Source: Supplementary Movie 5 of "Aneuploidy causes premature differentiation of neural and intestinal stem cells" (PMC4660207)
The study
The authors use Drosophila mutants to ask what an abnormal chromosome number does to stem cells and tissues, mainly neural stem cells (neuroblasts) of the larval central brain. Neuroblasts normally divide asymmetrically, into two cells of different size and fate.

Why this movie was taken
It is part of the basic description of mitosis in SakOE,mad2 neuroblasts. SakOE overexpresses the centriole kinase Sak (fly Plk4), known to give extra centrosomes; mad2 removes a spindle assembly checkpoint protein. Mid third-instar brains were dissected and filmed live by spinning disc microscopy (60x objective, z-stacks at 1 µm steps). Histone 2B-RFP (red) shows chromosomes and nuclei; alpha-tubulin-GFP (green) shows microtubules and the spindle. Large top panel: merge; bottom left: histone-RFP in grey; bottom right: tubulin-GFP in grey. Neighbouring cells are also labelled. The printed clock runs from 00:00 to 34:30, read as min:s; 70 frames, so about 30 s apart. No scale bar is visible in the frames seen; whether each frame is one plane or a projection is not stated.

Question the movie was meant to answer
How does a neuroblast of this genotype go through mitosis and cell division?

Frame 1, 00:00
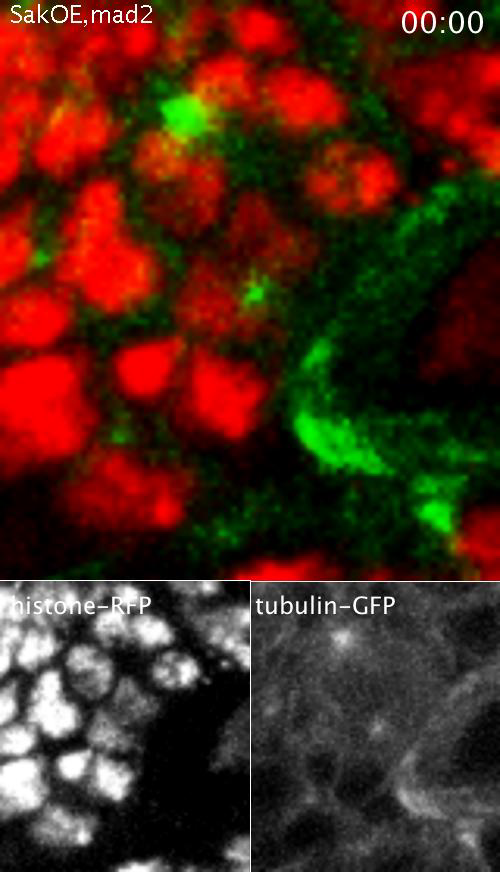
The system is a neuroblast lineage in the larval brain: large stem cells with smaller neighbours, probably ganglion mother cells and neurons. A neuroblast normally builds a bipolar spindle along its apical-basal axis, renewing itself and budding off a small ganglion mother cell. Two centrosomes usually organise the poles, while Mad2 helps restrain anaphase until kinetochores are attached. Here excess Sak should give extra centrosomes, which in other work can form additional poles that then cluster or become inactive, a correction that takes time. Without Mad2 that time may be missing, so the experiment asks whether chromosomes are segregated before the spindle is put right.

Two large cells could be neuroblasts. The one cut by the frame edge has tubulin around a broad tubulin-poor area with faint histone, probably the nucleus, and densest in a crescent on the side facing the small cells. This suggests interphase, with microtubules kept outside an intact nucleus. Between it and the small cells lies a wide territory of diffuse tubulin, with two tubulin foci, one much brighter, on opposite sides of faint, blurred histone. This may be a second neuroblast, seen partly through the compact, histone-rich nuclei of its progeny. I see no spindle or metaphase plate in either cell. The foci may be centrosomes or midbody remnants, and without a centriole marker they cannot be counted as extra centrosomes.

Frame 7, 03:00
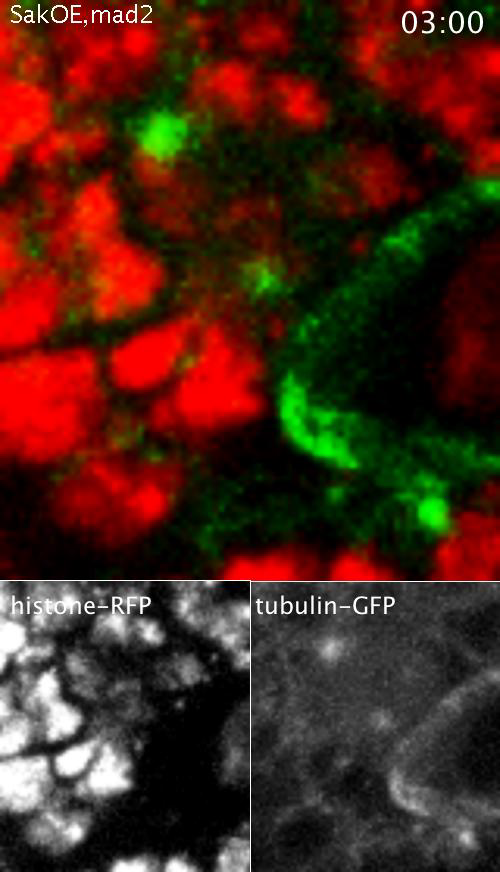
The territory between the small nuclei and the edge cell keeps its two tubulin foci over these three minutes, still without a spindle or a chromosome plate. The foci hold their places on opposite sides of faint histone and neither splits nor sends out a visible spindle, which argues against brief microtubule fluctuations. It fits centrosomes of a neuroblast that has not yet entered mitosis, although midbody remnants cannot be excluded. Two foci alone would be a normal centrosome number, so Sak's effect is not yet visible. Several small nuclei over the territory fade or change outline, so the tissue has probably shifted slightly through focus and more of the large cell may be coming into view.

The edge cell is unchanged. Its microtubules stay outside the tubulin-poor area holding faint, diffuse histone, and its crescent persists on the side facing the smaller cells. The crescent's brightness rises and falls between frames, so I would not read that as microtubule growth. The absence of Mad2 cannot be judged yet, since its checkpoint role matters once chromosomes are attaching to a spindle.

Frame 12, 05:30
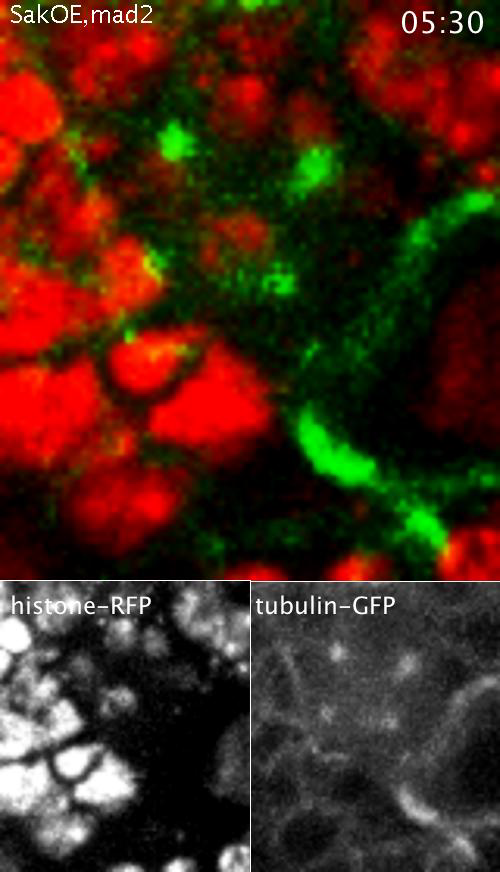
A neuroblast is probably entering mitosis in the tubulin-rich territory between the small nuclei and the large edge cell. Two tubulin foci were already there. A third becomes clear between 04:00 and 04:30 and, despite flickering, is still present at 05:30, when a weaker fourth can be made out near the small nuclei. Together they surround faint, changing patches of histone, which may be condensing chromosomes.

This arrangement fits a cell entering mitosis with several active microtubule-organising centres, as expected from excess Sak. Centrosomes normally nucleate more microtubules at mitotic entry, but the newer foci could also have moved into the imaged depth, and some may belong to neighbouring cells. No fibres yet join them into a spindle, and no plate is visible, so the loss of Mad2 remains untested.

The edge cell keeps its diffuse nucleus and dense crescent of microtubules, and shows no sign of entering mitosis.

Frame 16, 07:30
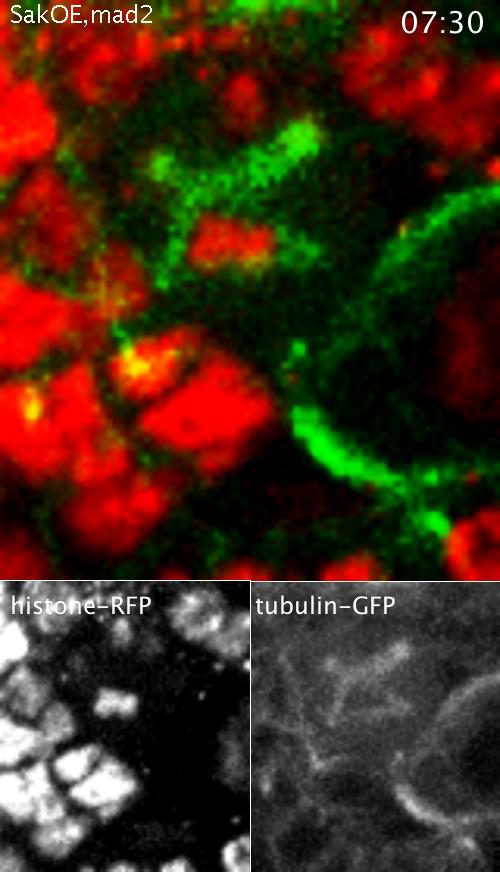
The neuroblast has entered mitosis and is assembling a multipolar spindle, which confirms the tubulin-rich territory as the dividing cell. Its histone condenses first, with the faint patches becoming one compact bar by 06:00 that then brightens. Fibres follow: faint strands at 06:30, then at 07:00 a thick bundle from the focus farthest from the small nuclei and a thinner one from the focus beside them. By 07:30 these meet in a branched array that also reaches the third focus, while a fourth, shorter arm runs from the chromosomes toward the edge cell. The nuclear envelope has probably become permeable, letting microtubules reach the chromosomes.

About four foci thus behave as active poles, much stronger evidence for extra centrosomes than foci alone, though centrioles are unlabelled. The poles remain apart, with no clear clustering yet. The chromosomes lie off-centre among the arms, suggesting prometaphase with uneven pulling. They have not separated, so the effect of losing Mad2 is still unseen.

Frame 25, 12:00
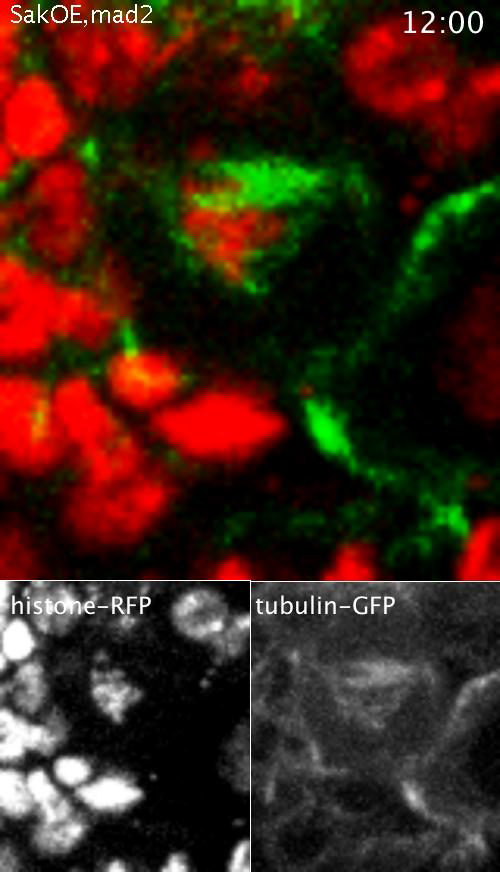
The neuroblast reorganises its multipolar spindle without making it cleanly bipolar. The bundle from the far pole thickens by 09:00, while the short arm toward the edge cell fades and the branches nearest the small nuclei draw into a shorter, denser group. By 10:30 the spindle is roughly triangular: the thick bundle and an arm toward the small cells form one side, and weaker fibres converge beyond the chromosomes. This probably reflects partial pole clustering by motors and crosslinkers, although spindle rotation could also hide or superimpose arms.

The chromosomes respond to this uneven geometry. From 09:00 a small histone patch extends from the main mass toward the small cells, suggesting pulling by more than two poles rather than a balanced metaphase plate. At 12:00, after little change at 11:00, the histone is broader and looser, with tubulin running between its parts. This could be the start of anaphase, some five to six minutes after fibres appeared, before clustering is complete, as losing Mad2 would allow. But no sets have moved apart, and a tilting chromosome mass could look the same.

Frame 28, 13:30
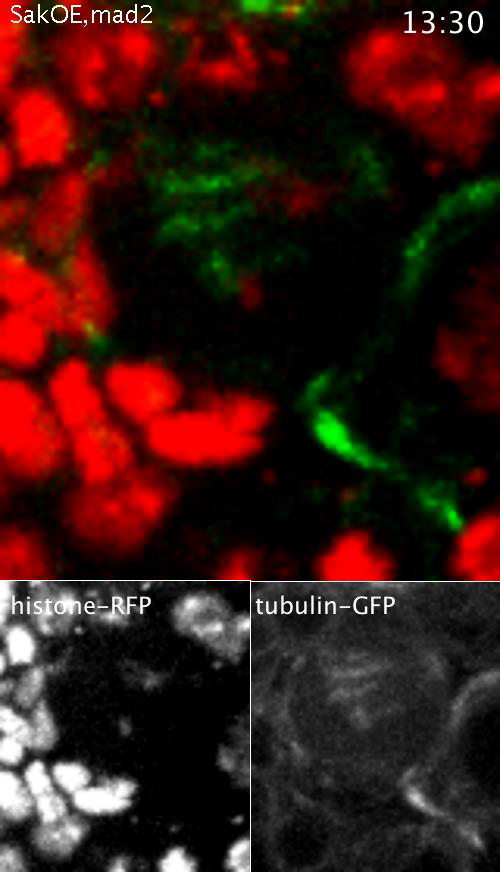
The neuroblast has probably entered anaphase with its spindle still multipolar, so the loosening at 12:00 now looks like the start of segregation. By 12:30 the histone has broken up: the larger visible part moves toward the far pole, while a smaller part lies apart on the side facing the bottom group of small nuclei. Both remain separate through 13:30, whereas a tilting plate should have stayed in one piece. A very faint patch beside the upper small cells was already there at 12:00, before the sets parted, so it is more likely a neighbouring nucleus than a third set.

The thick bundle gives way to thinner, roughly parallel fibres behind the departing chromosomes, consistent with kinetochore fibres shortening and midzone microtubules remaining. These fibres run toward the side of the upper small cells, steeply across the line joining the two visible sets, so a further share of chromosomes may have gone that way outside the imaged depth. The histone dims as well, so shares cannot be compared.

Separation about six minutes after fibres appeared is not unusually early, since wild-type neuroblasts leave mitosis some six to seven minutes after nuclear envelope breakdown (PMC4660220). What fits the loss of Mad2 is that anaphase kept ordinary time although the poles had not clustered. No furrow is visible yet.

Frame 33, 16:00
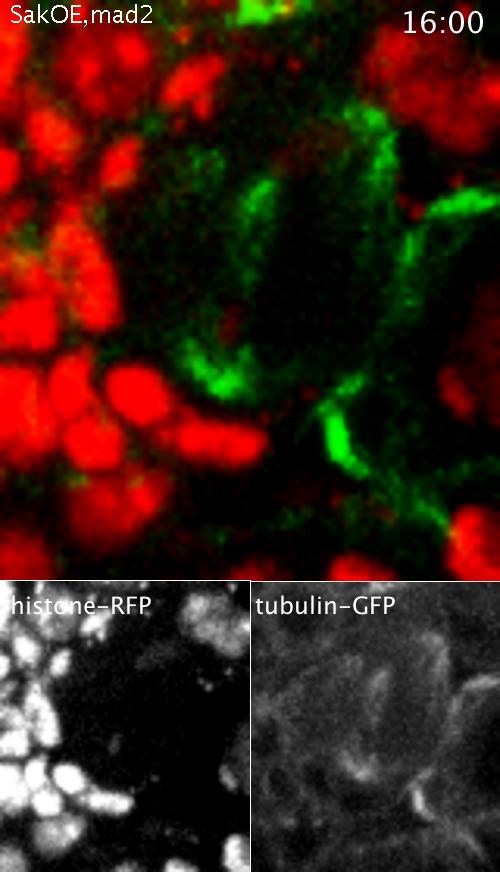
The neuroblast is moving through late anaphase, and its microtubules are rearranging for exit from mitosis. The parallel fibres left behind by the chromosomes gather into a dense array at 14:00, then into a narrow band by 15:00-16:00. That fits a central spindle in which crosslinkers and motors concentrate overlapping microtubules, usually where signals for furrowing are focused. By 16:00 the band lies along the line between the two visible sets, not across it. It may be a bundle that has swung round to join them, or an overlap zone facing a third set outside the imaged depth, and the movie does not separate these. I see no clear furrow.

Meanwhile, tubulin builds up as a cap beyond the larger chromosome set and along the cortex facing the edge cell, probably astral microtubules growing at that pole. A second array appears faintly near the bottom small nuclei at 14:00 and becomes strong by 15:30, outlasting the brightness flicker. The small histone patch drifts toward it, strengthening the case for an extra pole capturing its own chromosomes. Weak tubulin near the upper small cells may mark a third pole, but no chromosomes can be traced to it, so tripolar segregation is plausible rather than proven.

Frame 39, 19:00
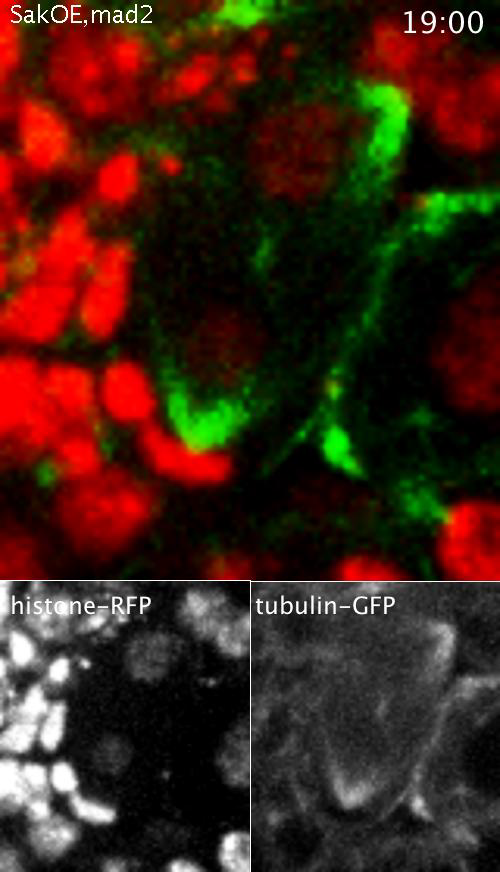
The neuroblast leaves mitosis and rebuilds nuclei in telophase, but I see no sign that it is dividing its cytoplasm. From 16:30 both tracked chromosome sets swell and round into smooth, faint nuclei, as expected when chromatin decondenses inside a new envelope. By 19:00 the one near the far pole has grown about one and a half times in diameter; the other nearly doubles but remains smaller, though focal depth affects size. Each nucleus sits inside a strengthening tubulin cap; the bottom one opens into a V that cradles its nucleus, probably centrosomal microtubules regrowing.

The central spindle shrinks to a compact spot by 17:30, then fades to a trace. In a wild-type neuroblast from the same study it shortens to a rod between the daughters and also dims about seven to eight minutes after the chromosomes part, so fading alone does not show that division failed. More telling, tubulin fills one continuous territory around both nuclei with no visible indentation. Cytokinesis may therefore be failing, although membranes are unlabelled and a furrow could lie at another depth.

No third nucleus appears, and tubulin near the upper small cells stays weak. Two-way segregation after late clustering and a third set outside the imaged depth both remain possible.

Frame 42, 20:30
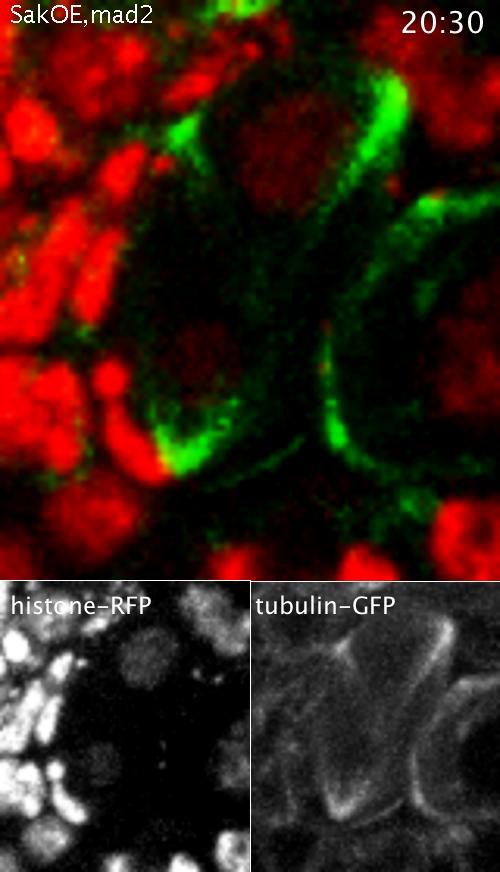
The neuroblast is settling into interphase with two nuclei of unequal size and still no sign of splitting between them. The nucleus near the far pole is brighter and about 1.4 times as wide as the bottom one, and both now swell little. They drift slightly apart, by less than a tenth of their spacing, probably as the cell lengthens toward its tubulin caps. The last trace of the central spindle is lost by 20:00. A wild-type remnant has almost faded at the same stage, about eight minutes after the chromosomes part, so this says little about whether cytokinesis failed.

A third microtubule-organising centre becomes clear beside the upper small cells. It is weak at 19:30, a small focus at 20:00, and by 20:30 a bright apex with arms running around the large nucleus and down the cell's side. Together with the far cap and the bottom V, it places three centres around one shared territory. This renews the case for a third spindle pole, though the focus may partly have drifted into view.

The large nucleus lies between two of these centres, so it may have gathered chromosomes from both poles, but no third set was traced.

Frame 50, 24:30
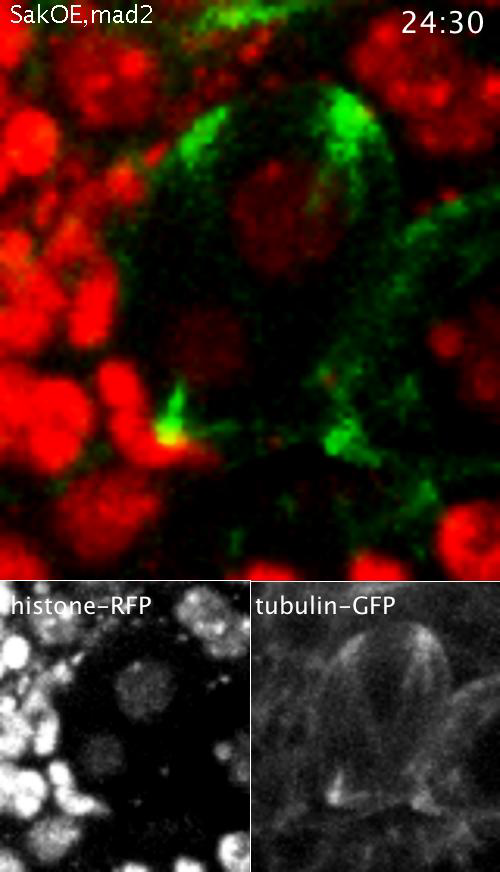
The neuroblast's two nuclei come closer together, as they could in one cell with a shared cytoplasm. From about 21:30 the large nucleus moves steadily away from the outer end of the cell toward the smaller one, which stays nearly in place and hardly grows, and the distance between their centres falls by about a third. This fits failed cytokinesis but does not prove it: in a wild-type neuroblast from the same study, the daughter nuclei also settle close together on either side of their boundary.

Microtubules from the far cap and the bottom V lengthen along the side facing the edge cell. By 22:00-23:00 they form a nearly continuous border around both nuclei. This fits an interphase array growing from several centrosomes and following a shared cortex. All three centres persist and the one beside the upper small cells broadens, making brief drift into view a weaker explanation. By 24:30 a faint band of tubulin also lies between the nuclei, reaching down from that third centre. It may be a microtubule bundle or merely cytoplasm between two dark nuclei, but a forming boundary cannot be excluded.

By 24:00-24:30 the border thins and the bottom array shrinks to a focus with a short spike. That may be remodelling, but nearby nuclei also change outline, so a focal shift is likely.

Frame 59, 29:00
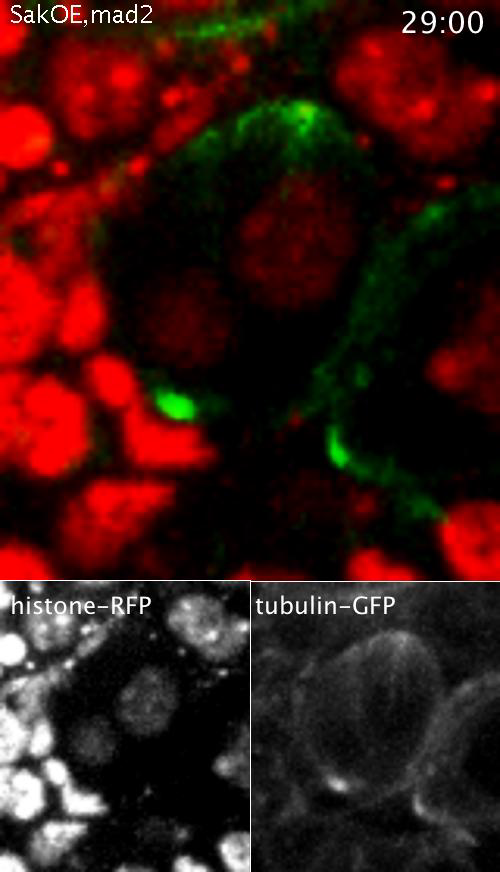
The probably binucleate neuroblast is consolidating into a rounder interphase cell. The two nuclei swell only slightly, by about 5% in diameter, which suggests that most nuclear import after mitosis is done. The gap between them halves, mostly through movement of the large nucleus. A strand from the far cap reaches over that nucleus until about 27:00, so microtubules or their motors may be positioning it.

The cell's microtubule outline changes from a tall shape with a corner at the bottom array to a smooth oval by 27:00-29:00, enclosing both nuclei without a notch. A thin tubulin strand does run between the nuclei, from the centre beside the upper small cells toward the edge-cell side, and is clearest at 26:30-27:30. It does not clearly reach the opposite border and dims as that centre weakens, which fits a microtubule bundle better than a finished partition. Still, a wild-type division boundary can also show as a thin tubulin line, so failed cytokinesis remains probable, not certain.

The bottom array opens from a spike into a fan by 25:00-26:00, flattens into a crescent under the cortex at 27:00-28:00, then compacts. Its recovery means the shrinkage at 24:30 was not loss of the centre. At the outer end, the far cap shifts toward the weakening third centre, leaving one broad crescent by 29:00. The two may be gathering together, but a focal shift could produce the same blending.

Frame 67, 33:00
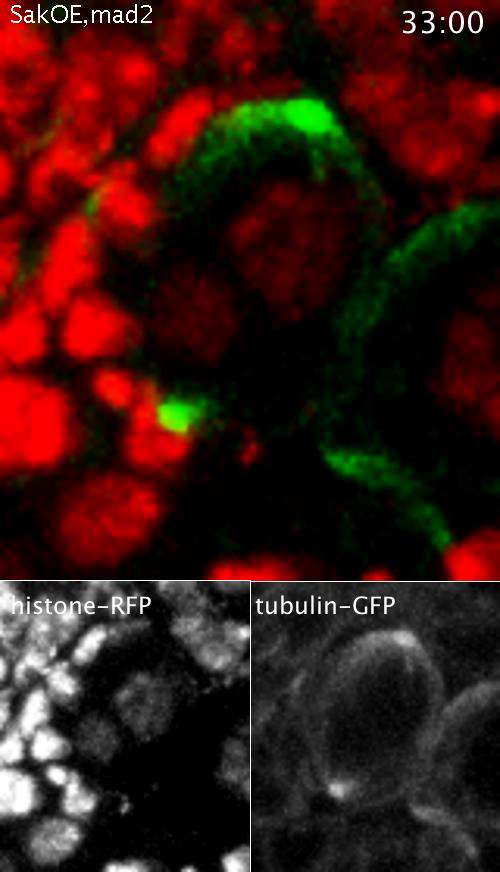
The neuroblast has settled in interphase with two unequal nuclei. They remain side by side with little further swelling or approach, so the rapid growth after mitosis has probably slowed. Neither recondenses chromatin or fuses with the other.

Until 31:30, fine microtubules fan from the outer crescent lengthwise through the cell. By 32:30-33:00 tubulin lies mainly in a rim around a darker interior, but neighbouring nuclei change outline at the same time, so this is probably a different depth rather than fibre loss. That shift is useful: the strand seen between the nuclei at 26:30-27:30 has faded, and at this level the rim encloses both without a furrow or clear partition. A finished division boundary should have lasted and extended through depth, so this favours one cell with two nuclei.

Microtubule-organising activity now sits at opposite ends: the persistent bottom focus and the outer crescent, which shows a bright focus and a short strand toward the large nucleus. The centre beside the upper small cells is no longer separate, consistent with gathering of centrosomes, though the focal shift prevents a firm count.

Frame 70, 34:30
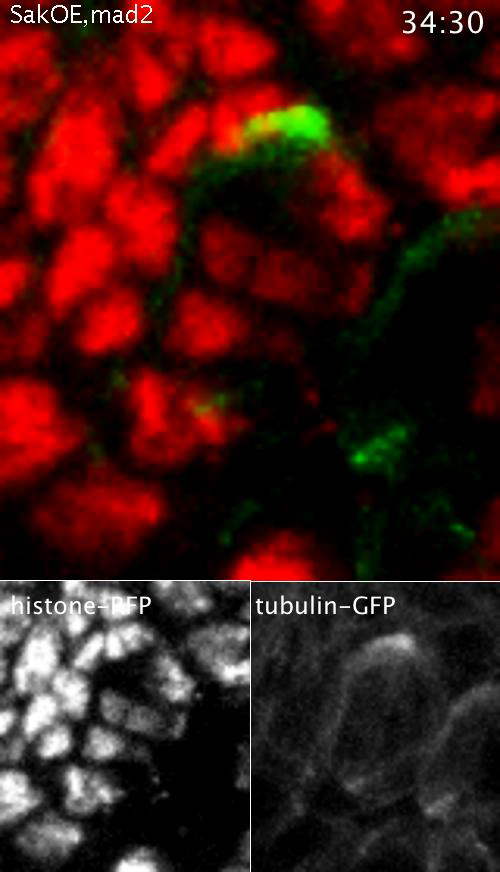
The neuroblast shows no new step of its own: the tissue is probably moving through focus, carrying the two nuclei out of the imaged depth. The larger nucleus fades by 34:00 and several brighter, more compact nuclei appear inside or over the cell's outline by 34:30, while the edge cell's nucleus also slips away and surrounding nuclei change outline. Within 90 seconds this fits small progeny overlying the stem cell better than nuclear fragmentation or renewed condensation, although extra small nuclei of its own cannot be excluded. The bottom focus dims for probably the same reason, while the outer crescent stays strong. The tubulin rim remains one oval without a partition.

Overall, this neuroblast built a multipolar spindle and began anaphase before its poles fully clustered. It probably failed cytokinesis, leaving one cell with two unequal nuclei and several organising centres. Chromosome shares, centrosome number and Mad2's contribution cannot be measured from this cell alone.

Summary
A neuroblast normally uses two centrosomes to build a bipolar spindle, then divides into unequal cells. Excess Sak is known to add centrosomes, and without Mad2, anaphase does not wait for spindle correction. This neuroblast showed two tubulin foci from the start and several around condensing histone by 05:30. Fibres appeared at 06:30, and by 07:30 about four arms met around an off-centre chromosome mass. From 09:00 the arms partly drew together but never formed a clean bipolar spindle. The chromosomes loosened at 12:00 and had separated by 12:30, probably in anaphase. A central spindle condensed by 15:00-16:00, then vanished by 20:00 with no visible furrow. Two unequal nuclei re-formed from 16:30, and three organising centres were clear by 20:30. The nuclei then approached inside one rounded tubulin outline (24:30-33:00), with a tubulin strand between them that was clearest at 26:30-27:30 and later faded. The two centres at the outer end became one crescent. The last frames mainly reflect a focal shift.

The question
The movie answers partly. This neuroblast assembled a multipolar spindle (07:30), entered anaphase before its poles had fully clustered (12:00-13:30), and separated at least two chromosome groups. It then probably failed cytokinesis between them, leaving two nuclei in one cell (24:30-33:00). Multipolar assembly is the clearest part; anaphase onset is fairly clear. Cytokinesis failure is supported by the shared, unnotched outline, but membranes are unlabelled and the transient strand between the nuclei leaves some doubt. In another SakOE,mad2 neuroblast of the study (Supplementary Movie 3), three chromosome sets separated, one was cut off, and a waist between the other two relaxed into a single rounded cell. A third set, or even a third product, outside the imaged depth is therefore possible here too. How chromosomes were shared and how many centrosomes were present remain open. Anaphase about six minutes after the first fibres is not early: it took about six and a half in the study's wild-type movie and five in its SakOE movie. Segregating on time with unclustered poles fits loss of Mad2, but one cell cannot show that Mad2 loss caused it.

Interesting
First, the two nuclei differ about 1.4- to 1.5-fold in diameter although they appear to share cytoplasm (20:30-33:00). This could reflect unequal chromosome shares, or unequal access to microtubules and imported material. The difference is fairly certain, its cause is not. Chromosome-specific FISH and nuclear volumes from full z-stacks would test it.

Second, a central spindle forms without a visible furrow, and by 16:00 it lies along the line between the two visible sets after its fibres had run across it at 13:30 (13:30-20:00). Either the bundle swung round, or it faced a third set out of view. Its later loss is not itself evidence of failure, since the wild-type remnant also fades over about eight minutes. Extra poles may have misplaced or weakened the furrow signal, or a furrow may have regressed unseen. I am moderately confident of failure. Imaging a membrane marker with myosin, Pavarotti or anillin through the whole cell depth would separate these, with mad2-only and SakOE-only controls.

Third, several centres stay active after mitosis, and two apparently merge into one outer crescent (20:30-34:30). A wild-type interphase neuroblast keeps one active apical centrosome while its sibling is inactive (PMC7433902), so extra ones may gather there before the next spindle forms. Persistence is fairly secure, but merging is tentative. Centriole and pericentriolar markers, followed through the next mitosis, would test whether gathering favours bipolarity.

